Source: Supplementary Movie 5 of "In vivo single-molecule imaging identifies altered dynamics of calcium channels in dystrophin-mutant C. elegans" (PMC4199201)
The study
The authors image and track individual voltage-dependent calcium channels at the surface membrane (sarcolemma) of body-wall muscle cells in intact adult worms, in resting and contracted muscles, with and without dystrophin.

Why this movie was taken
It shows a worm with normal dystrophin, held still with polystyrene beads and not anaesthetised, so some muscles can still contract; a white arrowhead marks contracting muscle. The worm expresses the channel subunit UNC-36 fused to a dark split-GFP. Injected M3 peptides, which supply the missing GFP strand, make it fluoresce only at the cell surface, so the GFP signal reports channels in the membrane; other haze may be tissue background. Single greyscale panel, thin inclined-sheet (HILO) 488 nm excitation, 80 ms per frame, 272 frames; no clock is printed. Scale bar 5 µm. The exact peptide dose for this movie is not stated.

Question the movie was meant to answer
How are the membrane calcium channels arranged in the muscle, and what, if anything, happens to their positions and spacing as the muscle contracts and relaxes?

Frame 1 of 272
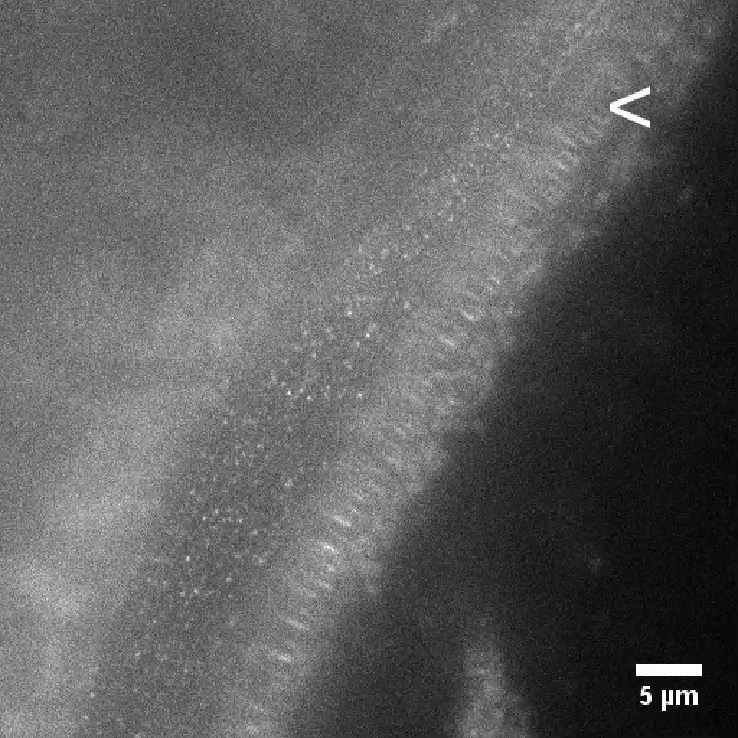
This is the body-wall muscle of an intact worm, a sheet of mononucleate, obliquely striated cells pressed against the hypodermis and cuticle. Depolarisation opens voltage-dependent calcium channels in the sarcolemma, and the calcium that enters drives contraction. From other work, EGL-19 forms the L-type pore and UNC-36 is its α2δ subunit. Dense bodies anchor the thin filaments to that membrane and, through the matrix and hypodermis, to the cuticle, so shortening pulls on the membrane holding the channels. The dystrophin complex, intact here, links cytoskeleton to matrix. The movie asks whether channels keep their places as the membrane deforms over about 22 s.

UNC-36 at the surface appears as discrete puncta in a long band parallel to the flank, some in short, irregular rows, typically about a micrometre apart. Each is probably one channel or a few, and the rows may follow the dense-body lattice, which is not labelled. Nearer the body edge lies a ladder of short transverse bars, roughly 1–2 µm apart. They could be channels along the muscle's striated architecture, or cuticle annuli or folds beside it; their motion may help decide.

The arrowhead marks muscle that contracts, but one frame cannot show shortening, so this is only the reference arrangement. Puncta look fainter there, perhaps because of haze or focus.

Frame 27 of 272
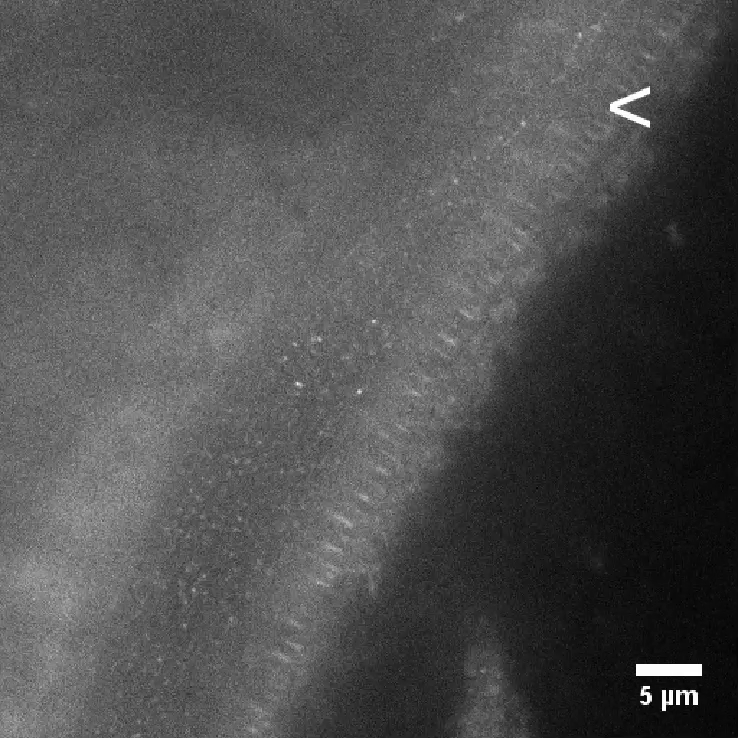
The muscle segment beside the arrowhead probably makes one small contraction and lets go. In the first 0.6 s its two ends draw together by 1 µm or more: body wall on the mid-band side slides about half a micrometre toward the arrowhead, while body wall beyond it slides about 0.9 µm the other way. Over the next second they part again, so this is not whole-worm drift.

UNC-36 channels ride with the wall. One bright punctum between mid-band and arrowhead goes 0.5 µm toward the arrowhead and then about 0.8 µm back, while a mid-band punctum moves about 0.2 µm or less. The axial gap between them falls from about 17.9 to 17.4 µm as the arrowhead segment relaxes. Channel spacing therefore seems to follow local stretch by a few per cent, the neighbour giving length when the contracting segment takes it.

The transverse bars move with nearby puncta, as expected if muscle is tied to cuticle through dense bodies, so shared motion cannot identify the bars.

Toward the arrowhead, puncta appear and fade, probably as sarcolemma tilts through the light sheet; bleaching may add to the loss.

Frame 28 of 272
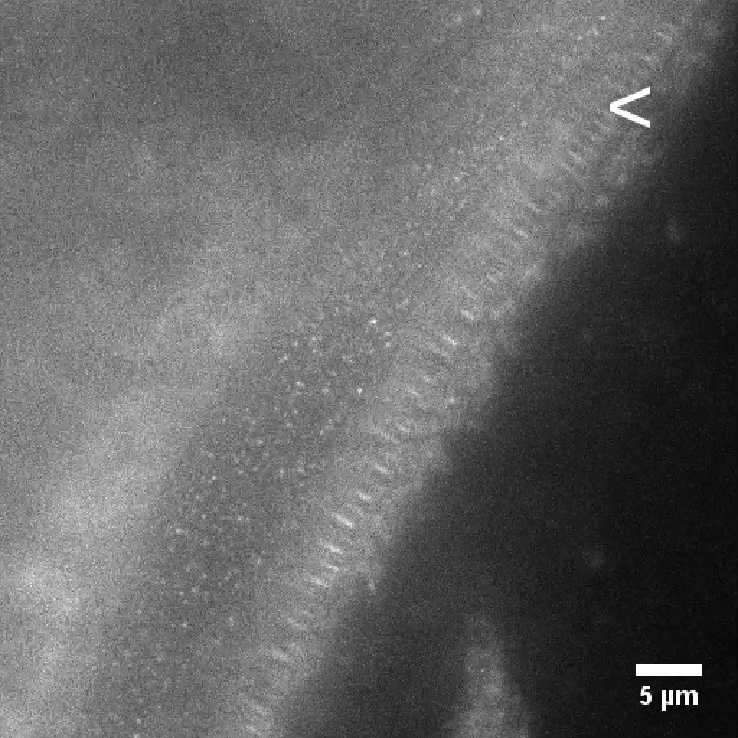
The channels are still in the sarcolemma, and in these 80 ms neither they nor the body wall move measurably. In the middle of the band, UNC-36 puncta recognisable in both frames stay put while many fainter neighbours fill the gaps; toward the arrowhead a sparse line gives way to a broader scatter.

This is far too fast for exocytosis to deliver so many channels. The whole field, inside and outside the worm, brightens by about a quarter, so better illumination probably reveals channels already present. Some of the earlier loss toward the arrowhead was therefore only dimming, since bleaching would not reverse like this, although slow bleaching may still be acting. A small return of membrane into the light sheet could add to the effect.

The transverse bars hold position too. With no movement of either, this interval says nothing about whether the muscle is contracting or easing.

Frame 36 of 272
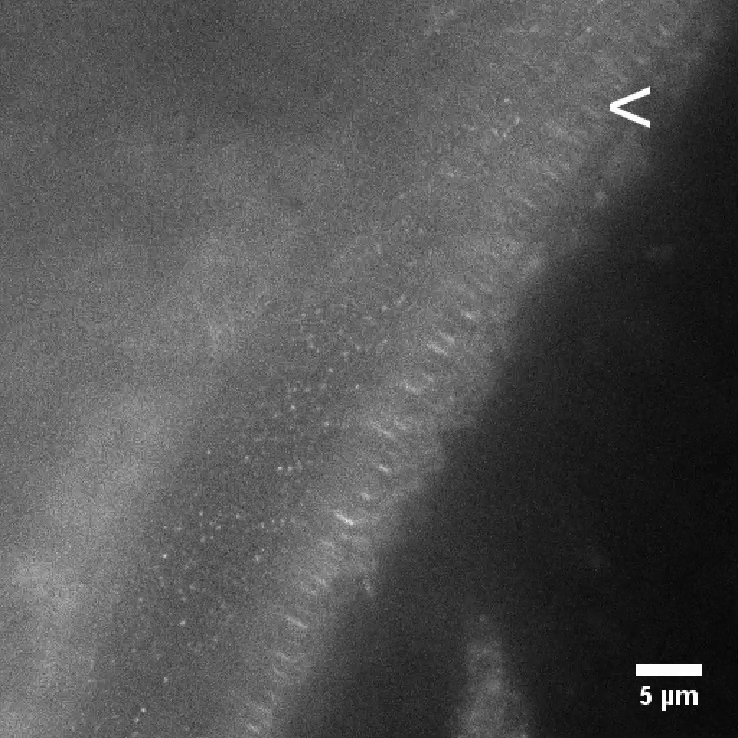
The muscle beside the arrowhead is probably beginning to shorten again, so far from its far end only. Over about 0.6 s, body wall beyond the arrowhead slides a little over 1 µm toward it, while the wall on the mid-band side barely moves. One end is drawn in and the other holds, as when a segment pulls against a better-anchored neighbour.

The channels in that neighbouring muscle stay where they are. Mid-band UNC-36 puncta and a bright punctum between mid-band and the arrowhead all keep their places to within about 0.2 µm, and their mutual spacing changes by less than 1%. This membrane is therefore not yet being stretched.

A speck beside the flank drifts toward mid-band, yet neither the bars nor the channels next to it follow. It is probably debris in the surrounding fluid and cannot be used to read contraction.

Fewer puncta are visible, but the haze dims everywhere, so light is a likelier cause than channel removal. The channels remain discrete, without clumping.

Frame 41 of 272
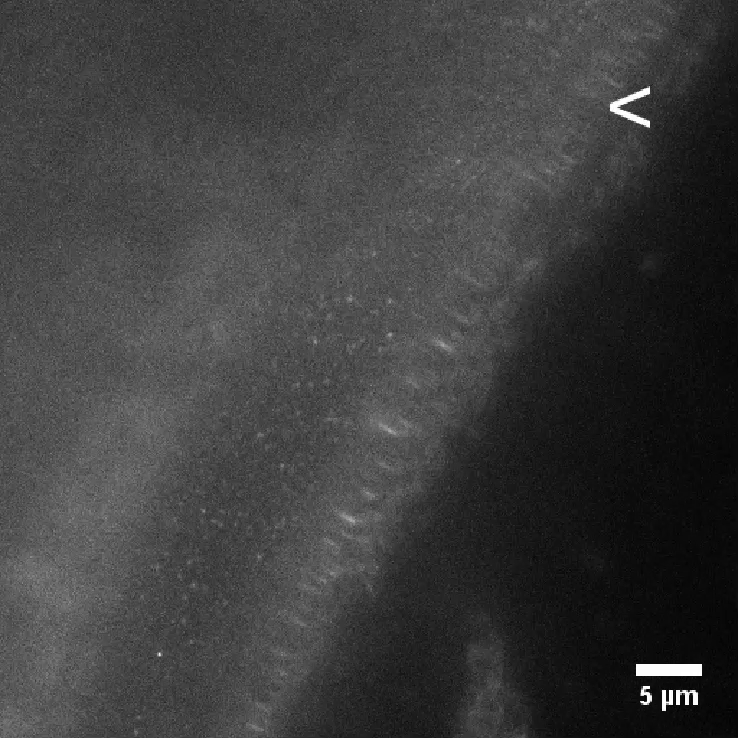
The muscle beside the arrowhead gives a sharp pull, and it drags the neighbouring membrane and its channels with it. Within about 0.4 s, body wall on the mid-band side of the arrowhead jumps about 1.5 µm toward it, while wall beyond stays nearly where it was, so the segment has shortened by about 1 µm more.

UNC-36 channels follow in proportion to their distance. A bright punctum between mid-band and the arrowhead moves about 1 µm, mid-band puncta about 0.5 µm, and those farthest away 0.2–0.3 µm. The membrane between is therefore stretched: puncta about 17.4 µm apart along the body end near 18 µm apart. No punctum is seen to lag or slip, which fits channels held in a sarcolemma that deforms as one sheet, probably with help from dense bodies.

The transverse bars move the same way and by similar amounts, as muscle fixed to cuticle would produce. Some puncta near the arrowhead smear into short streaks along the body, consistent with movement during the exposure.

Puncta fade in the last 80 ms, but haze dims inside and outside the worm too, so this is optical rather than channel loss.

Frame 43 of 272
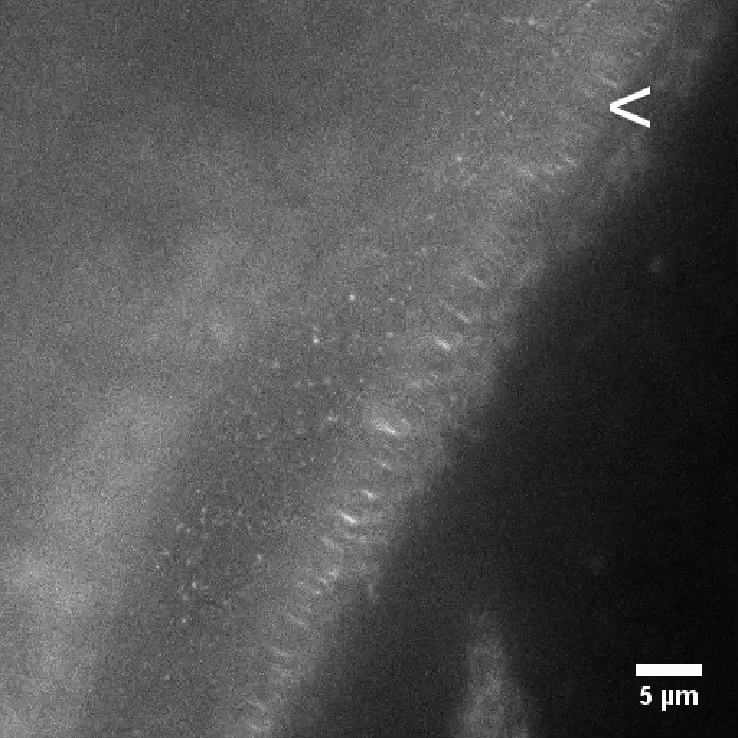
The muscle beside the arrowhead holds its shortened state, so the sharp pull is followed by a brief plateau. For 0.16 s the body wall on either side of the arrowhead shifts by 0.1 µm or so, with no sign yet of release.

The channels also hold, in membrane that is still stretched. UNC-36 puncta mid-band and between mid-band and the arrowhead move by no more than about 0.2 µm, and the wider gap between them, near 18 µm, persists. Channels that have just been carried up to a micrometre are thus neither sliding back nor drifting within the membrane over this time, which is a slightly stronger test of anchoring than rest alone.

Haze recovers inside and outside the worm, and a few faint puncta become visible near the arrowhead, so the last dimming was optical. One bright isolated punctum far from the arrowhead disappears despite the brighter field. GFP blinking or bleaching could do that, as could a local focus change, so it is not evidence of channel removal.

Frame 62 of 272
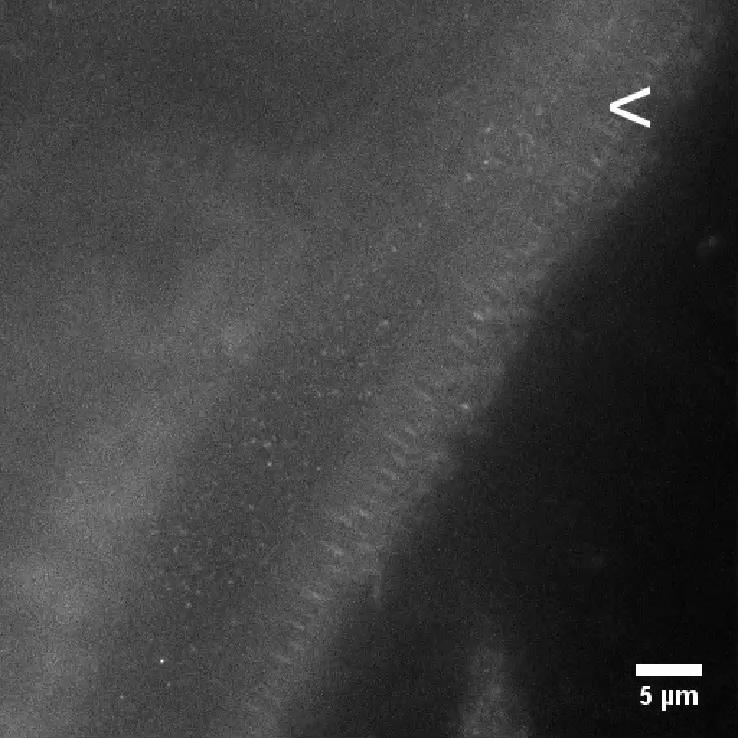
The muscle near the arrowhead lets go, and the membrane it had stretched recoils. After holding for about 0.4 s, body wall beyond the arrowhead moves away by roughly 1 µm over the next 0.8 s, so the segment lengthens. Wall between mid-band and the arrowhead slips back by about 0.5 µm, and the flank near the arrowhead fills outward.

The UNC-36 channels recoil with it. The bright punctum between mid-band and the arrowhead returns by about 0.7 µm and a mid-band one by about 0.5 µm; their axial gap shrinks from about 18.1 to 17.8 µm. It is the same pair of sites seen before and during the pull, so their spacing has widened and partly closed again without loss of either.

A denser field of puncta comes into view near the arrowhead for about half a second, probably as sarcolemma crosses the light sheet. The later fading is field-wide.

Near the arrowhead, one set of bars fades while another appears a few micrometres farther out toward the body edge. The body has probably rolled or bulged slightly, showing different surface, so this need not be folding or unfolding.

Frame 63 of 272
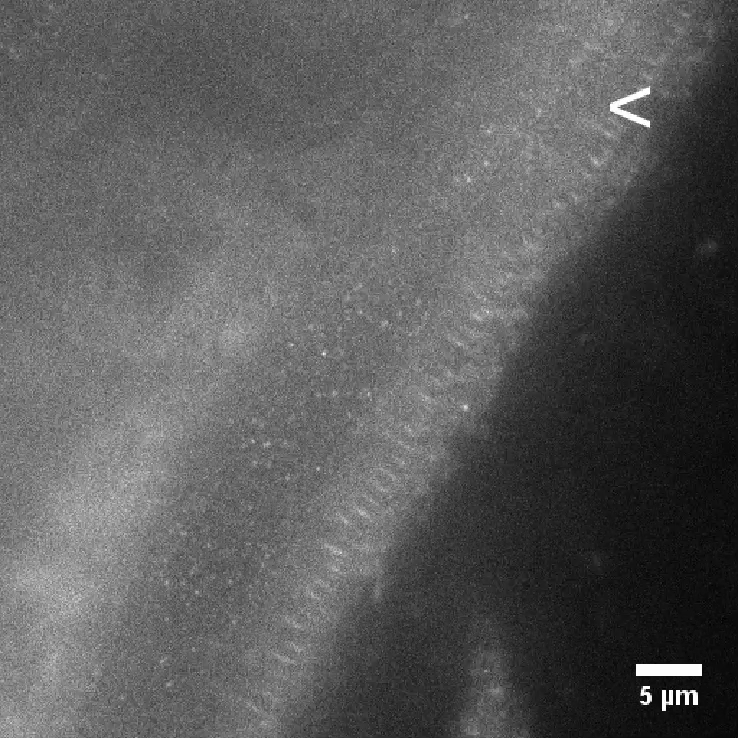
The muscle stays relaxed for this 80 ms, and its membrane channels are at rest with it. The UNC-36 puncta that can be matched, mid-band and in a short row near the arrowhead where the body had just moved, keep their places and mutual spacing to within about a quarter of a micrometre. Body wall on both sides of the arrowhead moves 0.2 µm or less, so neither a new pull nor further release can be seen.

The channels show no detectable lag or drift after the movement, as expected if they are held in the sarcolemma, although so short an interval also limits diffusion.

The tissue and the space outside brighten together by almost half, so the field-wide fading was optical and the extra faint puncta are not new channels. A few bright puncta appear or vanish singly, probably by GFP blinking or focus. The bars persist unmoved, still unidentified.

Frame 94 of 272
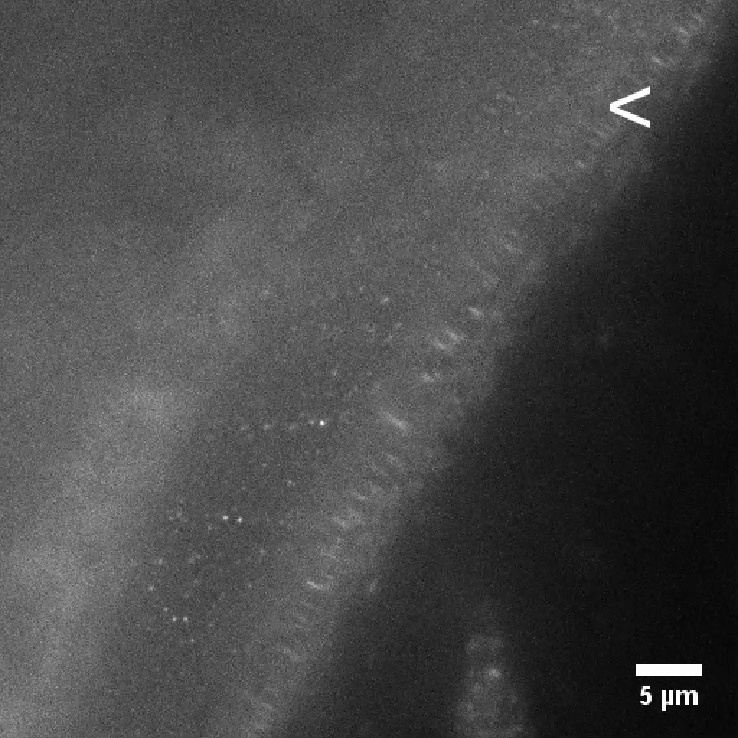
The muscle near the arrowhead shortens again, more slowly, and draws the neighbouring membrane toward itself. Over about 2.5 s, body wall between mid-band and the arrowhead moves about 1.3 µm toward the arrowhead, while wall right beside it hardly moves, so the last few micrometres in between are compressed by about a micrometre. Wall beyond the arrowhead also appears to draw in, less clearly.

Mid-band UNC-36 channels are carried along. An oblique row there shifts about 0.7 µm toward the arrowhead, almost all in the last second, with its puncta still separate and roughly 1–2 µm apart. An object outside the worm shifts a few tenths of a micrometre at the same time, so a small part may be drift, but the movement grows toward the arrowhead as a pull would make it.

The speck outside the flank travels roughly 10 µm toward mid-band, against the body wall beside it, which confirms that it is loose debris.

Nearer the arrowhead, puncta mostly fade, probably as sarcolemma leaves the light sheet, so spacing inside the contracting muscle cannot be compared with rest. Coarse bars grow brighter mid-band; a changed depth of focus could explain this.

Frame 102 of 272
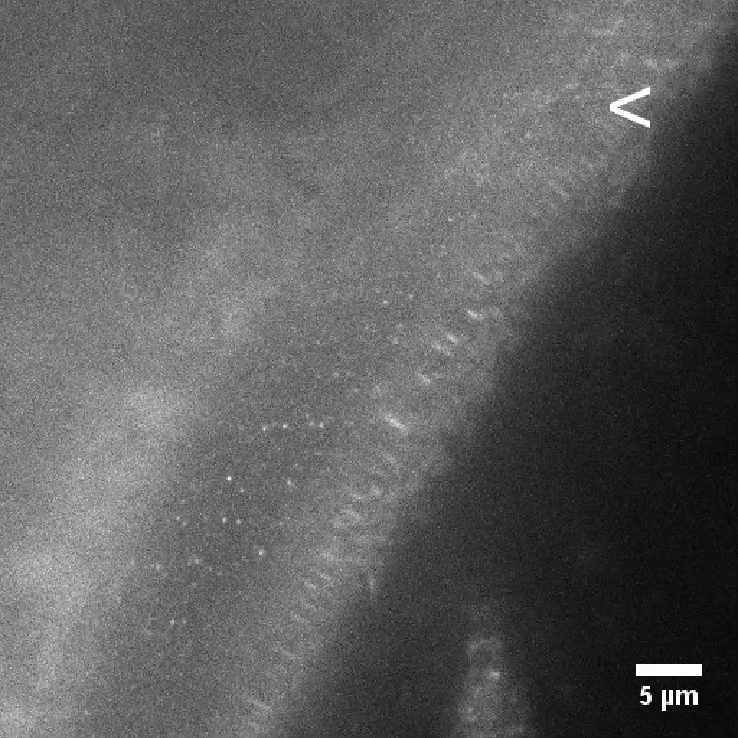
The muscle near the arrowhead starts to ease, while the membrane farther along stays in place with its channels. For about 0.4 s the body wall is nearly still; then wall beyond the arrowhead begins to move away faster than the near side follows, so the segment lengthens by nearly 1 µm. The flank there also fills out by roughly a micrometre and straightens, which persists through a dim moment.

Mid-band, UNC-36 puncta drift back by only 0.1–0.2 µm. A close pair stays about 1.1 µm apart, and most matched members of the neighbouring row shift by no more than about 0.3 µm. So far the recoil seen after the earlier pull is small here, perhaps because release has only begun. Solitary puncta that appear or vanish are probably blinking or crossing focus.

Short streaks and a fine ladder appear near the arrowhead while coarse bars mid-band stay put. Local tilt of the surface, or channels smeared by movement during exposure, could produce them. Spacing inside the active segment still cannot be measured.

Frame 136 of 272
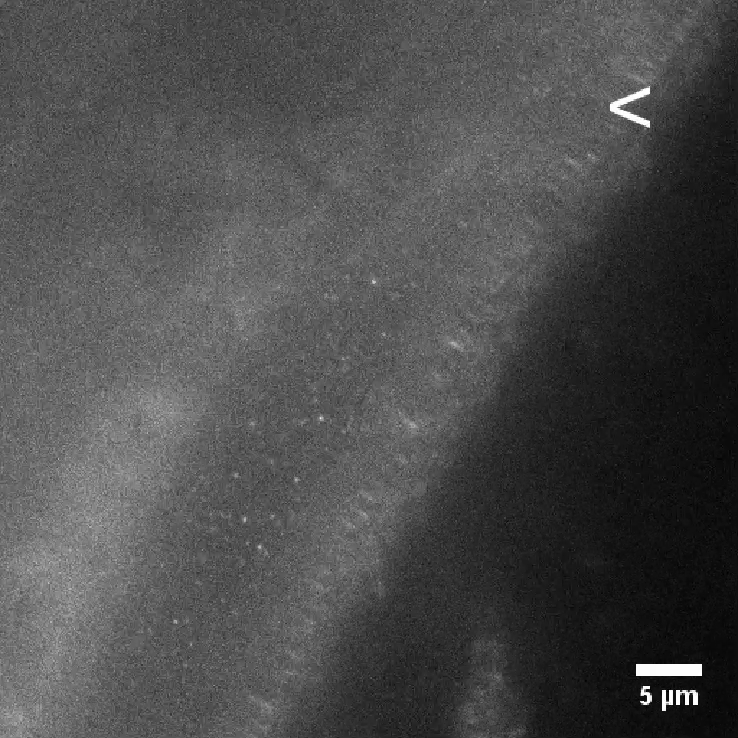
The muscle near the arrowhead completes its relaxation and then contracts again. In the first 1.3 s the segment lengthens by about 1–2 µm and holds; from about 2.5 s into the interval its two ends converge, wall on the mid-band side by nearly 1 µm and wall beyond by over 1 µm, shortening it by about a fifth in 0.9 s.

UNC-36 channels outside the segment are pulled toward it, in proportion to distance. Over the whole interval, puncta near the arrowhead side move about 2 µm, a pair lying across the band about 0.9 µm, and the farthest about 0.2 µm. That pair stays 2.1 µm apart. An object outside the worm shifts only about 0.2 µm, so this is not drift; the graded movement means stretch of the membrane between.

Beside the arrowhead, a cluster of bright puncta comes into view for about 2 s. Two of its members tentatively draw from about 3.4 to 3.0 µm apart as shortening begins, then fade. This suggests that channels crowd together within contracting membrane, but rests on one pair.

The bars move with the puncta, so their motion cannot separate cuticle from muscle. Field-wide dimming adds to the late losses.

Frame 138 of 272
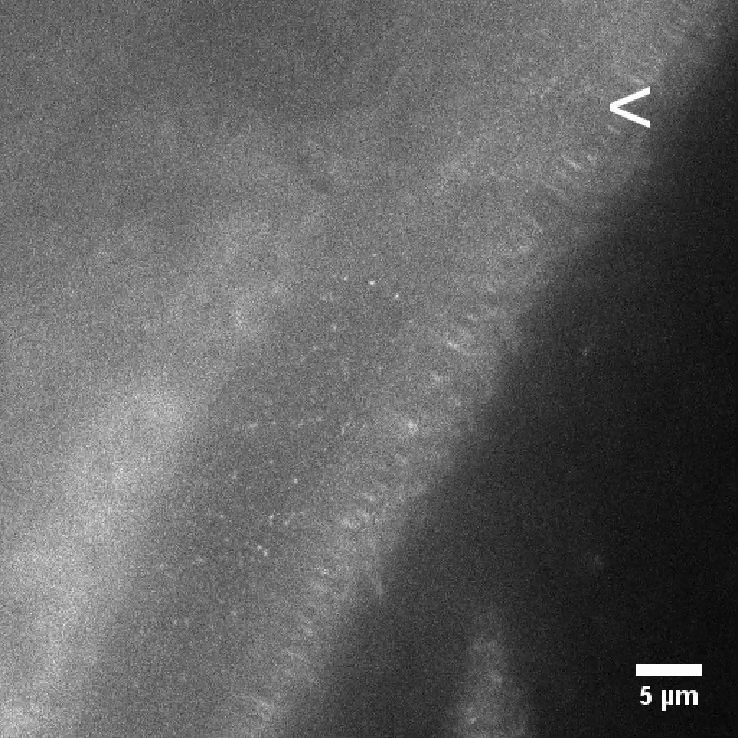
The muscle beside the arrowhead is near its shortest and almost still for this 0.16 s, and the membrane channels stay where its pull left them. UNC-36 puncta that can be matched move by no more than about 0.2 µm, and one mid-band pair remains close to 5.7 µm apart. The wall on both sides of the arrowhead also nearly holds, so there is no clear spring-back yet.

Individual puncta change much faster than the membrane moves: several bright ones fade although the field brightens, one lights up beside a steady neighbour, and a faint transverse row becomes clearer. GFP blinking or small focus changes fit this better than channels entering or leaving the membrane within 80 ms. The field-wide recovery also supports an optical cause for the last dimming.

The brightest transverse bars stay put while more appear between them, probably revealed by better light or focus, so they remain unidentified.

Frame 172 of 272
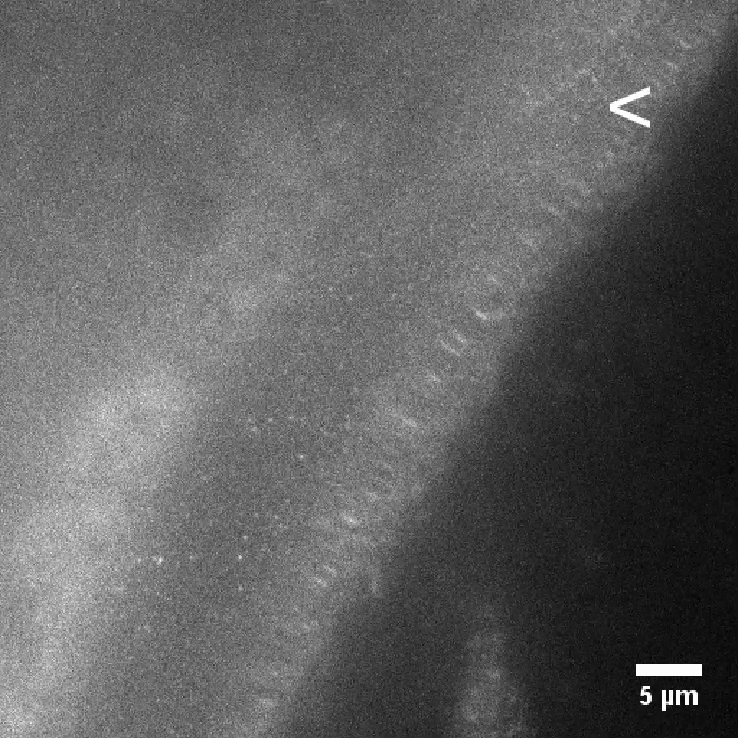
The muscle near the arrowhead relaxes fully and starts its next contraction. Over the first 1.8 s the two ends of the segment part by about 3 µm, with the mid-band side recoiling about 1.5 µm and the wall beyond it about as far the other way. In the last second the near side turns back and moves about 1 µm toward the arrowhead.

The channels follow both phases. A bright punctum at the edge of mid-band falls back about 0.7 µm, then returns by about 0.4 µm, and a likely second punctum nearer the arrowhead keeps within a few per cent of 7.2 µm from it, closest when the segment is most relaxed. The stretch imposed on this membrane by its neighbour is therefore small and reversible.

Deeper in mid-band, a transverse row of UNC-36 puncta stays within about 0.3 µm although its visible members change. A bright pair nearer the arrowhead fades and reappears in the same place before being lost, so blinking or focus explains such gaps better than channels moving away. Persistent rows point to fixed channel sites, possibly set by the dense-body lattice.

More puncta and short streaks come into view around the arrowhead, probably as membrane enters the light sheet.

